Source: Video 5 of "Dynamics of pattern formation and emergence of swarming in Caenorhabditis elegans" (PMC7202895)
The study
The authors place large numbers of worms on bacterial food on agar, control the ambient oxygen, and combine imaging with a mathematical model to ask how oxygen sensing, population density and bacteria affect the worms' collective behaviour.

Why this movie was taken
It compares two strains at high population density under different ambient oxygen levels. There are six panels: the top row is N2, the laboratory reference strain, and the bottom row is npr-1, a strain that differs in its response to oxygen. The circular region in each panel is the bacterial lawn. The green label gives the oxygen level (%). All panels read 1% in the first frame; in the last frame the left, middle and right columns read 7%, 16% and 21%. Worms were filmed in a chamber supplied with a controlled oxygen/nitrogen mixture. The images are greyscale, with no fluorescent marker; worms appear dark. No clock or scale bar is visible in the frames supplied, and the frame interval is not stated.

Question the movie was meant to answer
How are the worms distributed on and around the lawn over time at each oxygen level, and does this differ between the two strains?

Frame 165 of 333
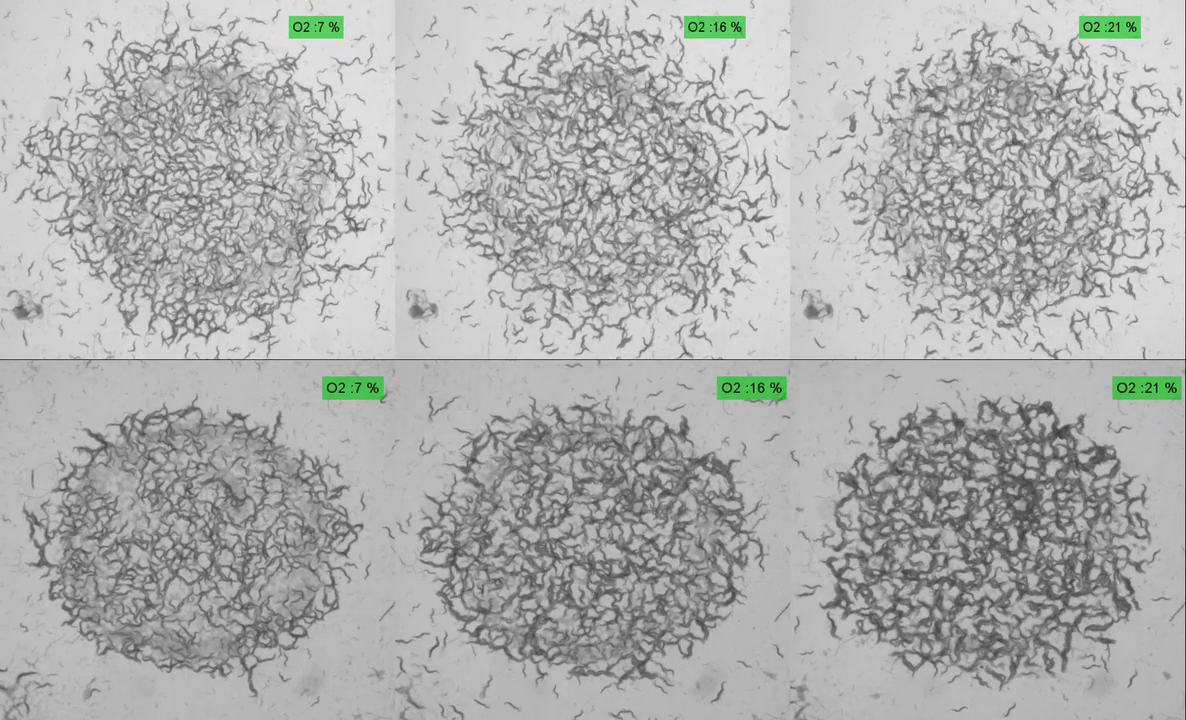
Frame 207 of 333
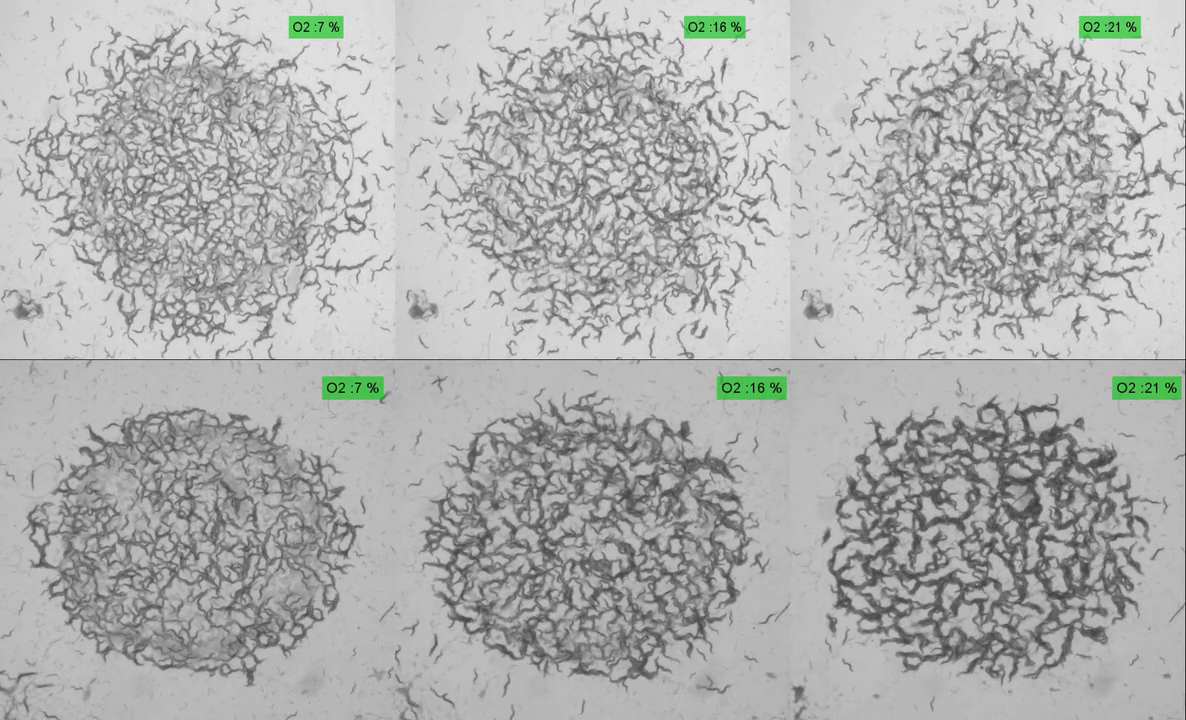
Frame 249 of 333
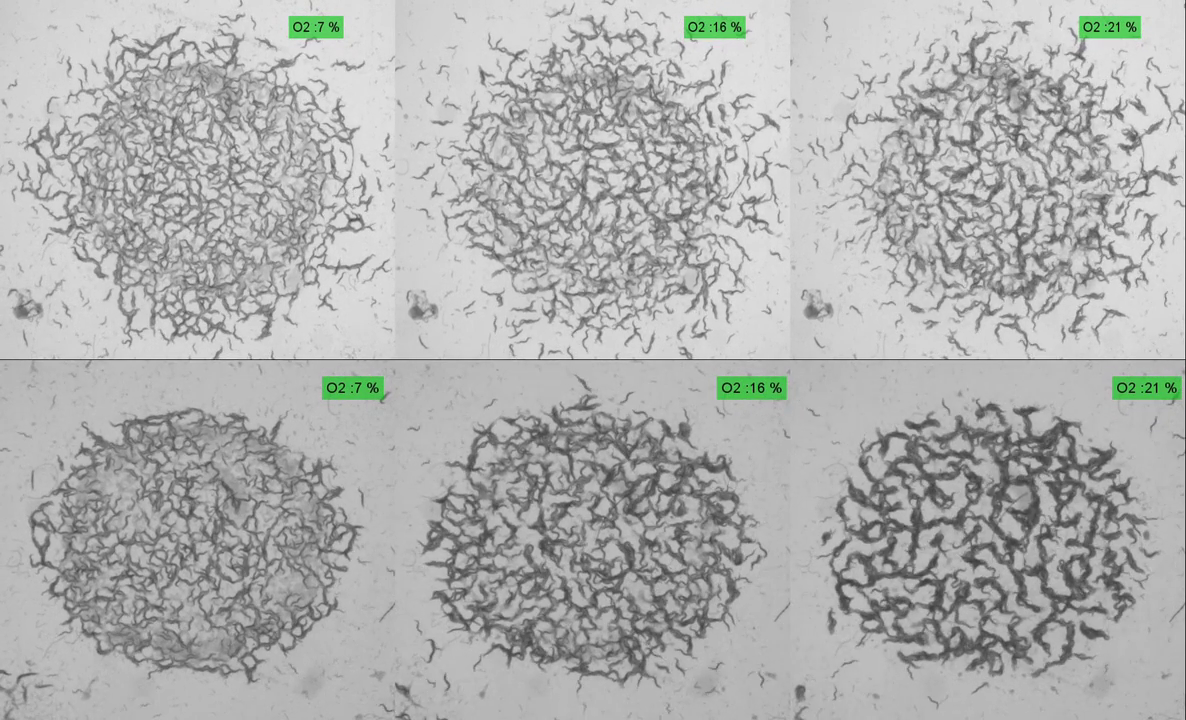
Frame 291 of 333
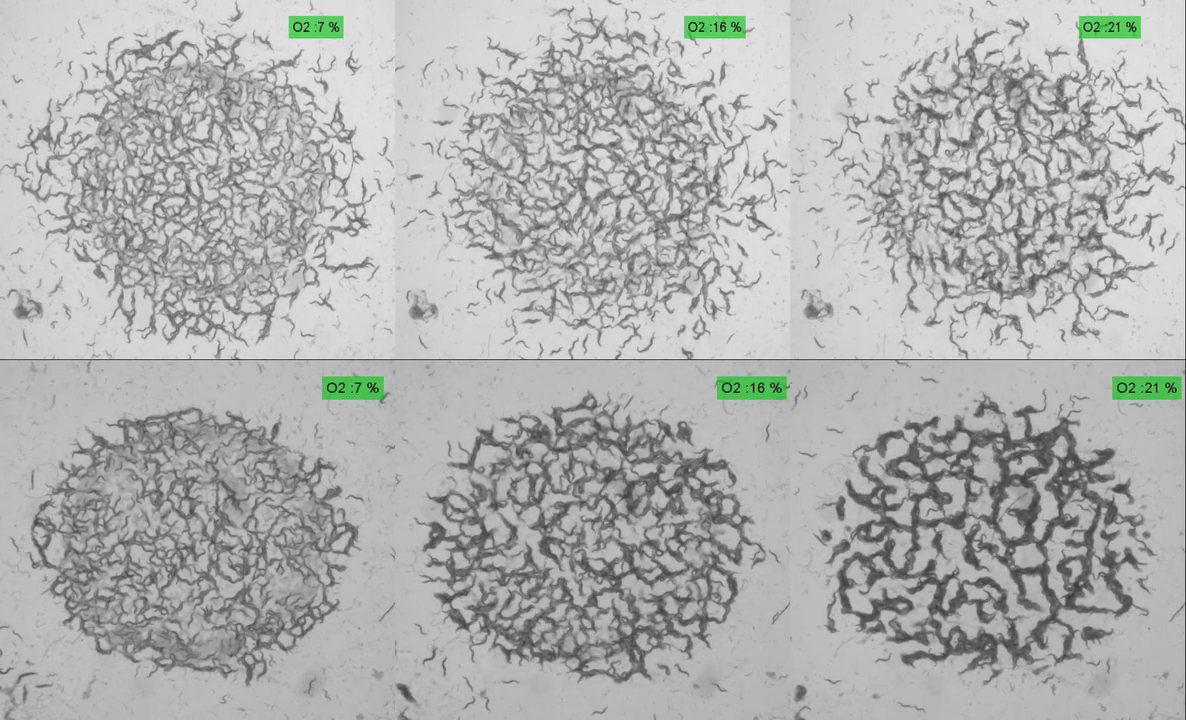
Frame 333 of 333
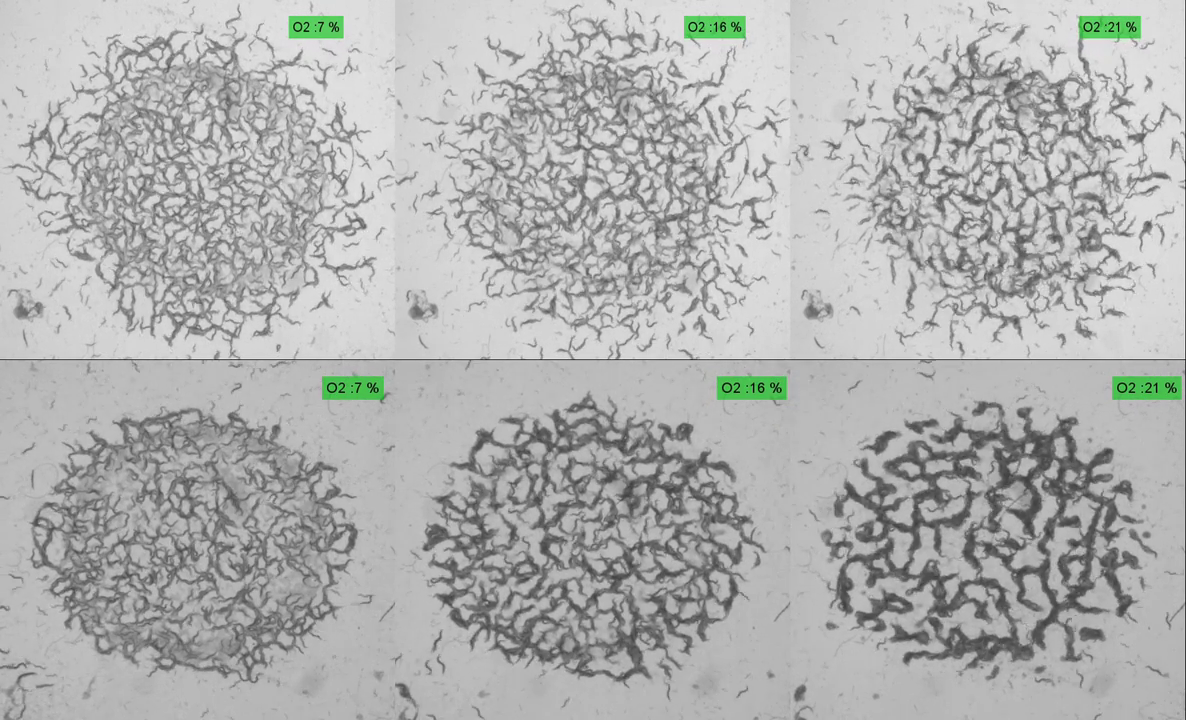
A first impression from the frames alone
A nearly arrested foam-like honeycomb of worms at moderate oxygen. Seen in frames: a patch of small closed polygons, with walls about one to a few bodies thick, forms near the lower margin by about 152-162 and remains recognisable there to the end, while the population barely coarsens. The notes mention small rings only briefly. Closed cells that last this long at 7%, without growing into thick strands, are not obviously explained by retreat from high oxygen. Inference: capillary adhesion, touch-driven end-to-side contact or dwelling could stabilise a thin network separately from oxygen-driven coarsening, which may then act on a scaffold already present.

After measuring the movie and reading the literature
Slowed, crowded worms form a slowly changing mesh
When oxygen is raised from 1% to 7%, crowded laboratory worms slow down and form a fine mesh with small openings that is slowly redrawn rather than frozen, a pattern the source paper already shows.

At high density, N2 worms at 1% oxygen move fast and their arrangement is lost within tens of frames. After the label changes to 7% at frame 86 they slow over about 60 frames, and small closed polygons appear, clearest at the lower margin. The polygons are real, and the region remains mesh-like to the end.

'Arrested' is too strong. Of 26 cells followed from frame 162, 16 lasted at least 87 frames but only 9 reached near the end, and the pattern correlation over that time is 0.38, against 0.90 for static debris. Within the patch, openings fell from 28 to 18 and grew by about half. Nor is the patch or 7% special: other N2 7% windows contain similar cells, and N2 at 16% keeps its pattern as well (0.50-0.53). The patch did have the longest median cell lifetime of seven regions, 117 frames, but it was chosen by eye.

Many openings come from crowding. Random curved rods at the same coverage gave 19 +/- 4, against 27 in the patch at frame 162 and 18 at the end. Only the early rounded cells (24 against 9.7 +/- 2.7) exceed that null.

Across the lawn centre, N2 at 7% coarsened least: 11.6 to 12.1 px, against 11.8 to 14.6 at 16% and 11.6 to 14.1 at 21%. From frame 162 the gap narrows, and npr-1 at 7% did coarsen. This is one plate per strain at most.

The source paper already shows this mesh (Figure 3-supplement 3) and hole patterns at high density (Figure 2e), and checks-10% near-stationary. In Video 9, npr-1 cells appear at 7% and are lost after the switch to 0%, so passive sticking alone does not hold them. But the N2 speed curve is flat from 7% to 21%, so slowing explains why a mesh forms better than why it coarsens less at 7%. Surface-tension networks are known (Sugi et al.); wetness and touch were not varied here, and the scaffold idea is untested.

One detail is left. The patch lies mostly just outside the lawn rim, and outer-fringe cells are commoner at 7% than 16% or 21% (0.87, 0.42, 0.24 per 1000 px2), with coverage also falling. Off-food N2 should be fast at 7%, so carried bacteria might keep them dwelling. That is inference. Labelled bacteria and a few labelled worms at 7% would decide it.

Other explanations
1. Capillary adhesion stabilises walls: main cause about 17%, contributor about 50%. For: shown for worm networks in PMC6379388; the source offers a capillary meniscus as a 'naive hypothesis'. Against: in 1 of 1 movies with the switch, npr-1 cells are lost when oxygen falls to 0%, so passive adhesion alone does not hold active worms. Not tested: wetness.
2. Touch-driven contact as main cause: about 5%. Not tested here. PMC6379388 found networks, with smaller compartments, in mec-4 mutants, in dauers without food.
3. Chance overlap of crowded curved bodies that then slow: part of the best explanation. Gives most of the count and all of it at frame 333; not the early rounded cells.
4. Scaffold for later coarsening: untested. In this movie each oxygen level starts from 1%; Video 9 passes from 7% through 0% before 16%, so the mesh is not carried over.
5. Compression or repeated frames: under 3%; no duplicates, and moving worms decorrelate under the same measure.

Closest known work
PMC7202895 (source, opened): nearest; same strain, oxygen and pattern (Fig. 3-supp 3, Fig. 2e). Left as new: only cell lifetimes, the size of N2 coarsening at each oxygen level, and the off-rim position, all from one plate. PMC6379388 (Sugi et al. 2019, opened): networks of worm bundles enclosing compartments, high density needed, attraction by surface tension. Differs: dauer larvae, food-free surfaces, compartments remodelled in about 100 s, no oxygen control. PMC6522220 (Ding et al. 2019, opened at keyword passages): aggregation of npr-1 and N2 by density-dependent reversal and speed; treats adhesion as unlikely to explain the strain difference; no honeycomb in the passages read. Searches 18-20, 24 and 37 gave nothing closer.

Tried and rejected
Threshold segmentation missed thin walls, replaced by a ridge filter. Closed-cell count as evidence of foam: rejected, random rods and moving 1% worms give similar counts. The patch as uniquely regular or persistent: rejected, although its median cell lifetime was the longest of seven regions (117 frames). 7% as the most persistent oxygen level: rejected, 16% equals it. Video 6 counts as a clean negative: rejected. Worm exchange along walls: could not be tested, worms are unlabelled and about 3 px wide.

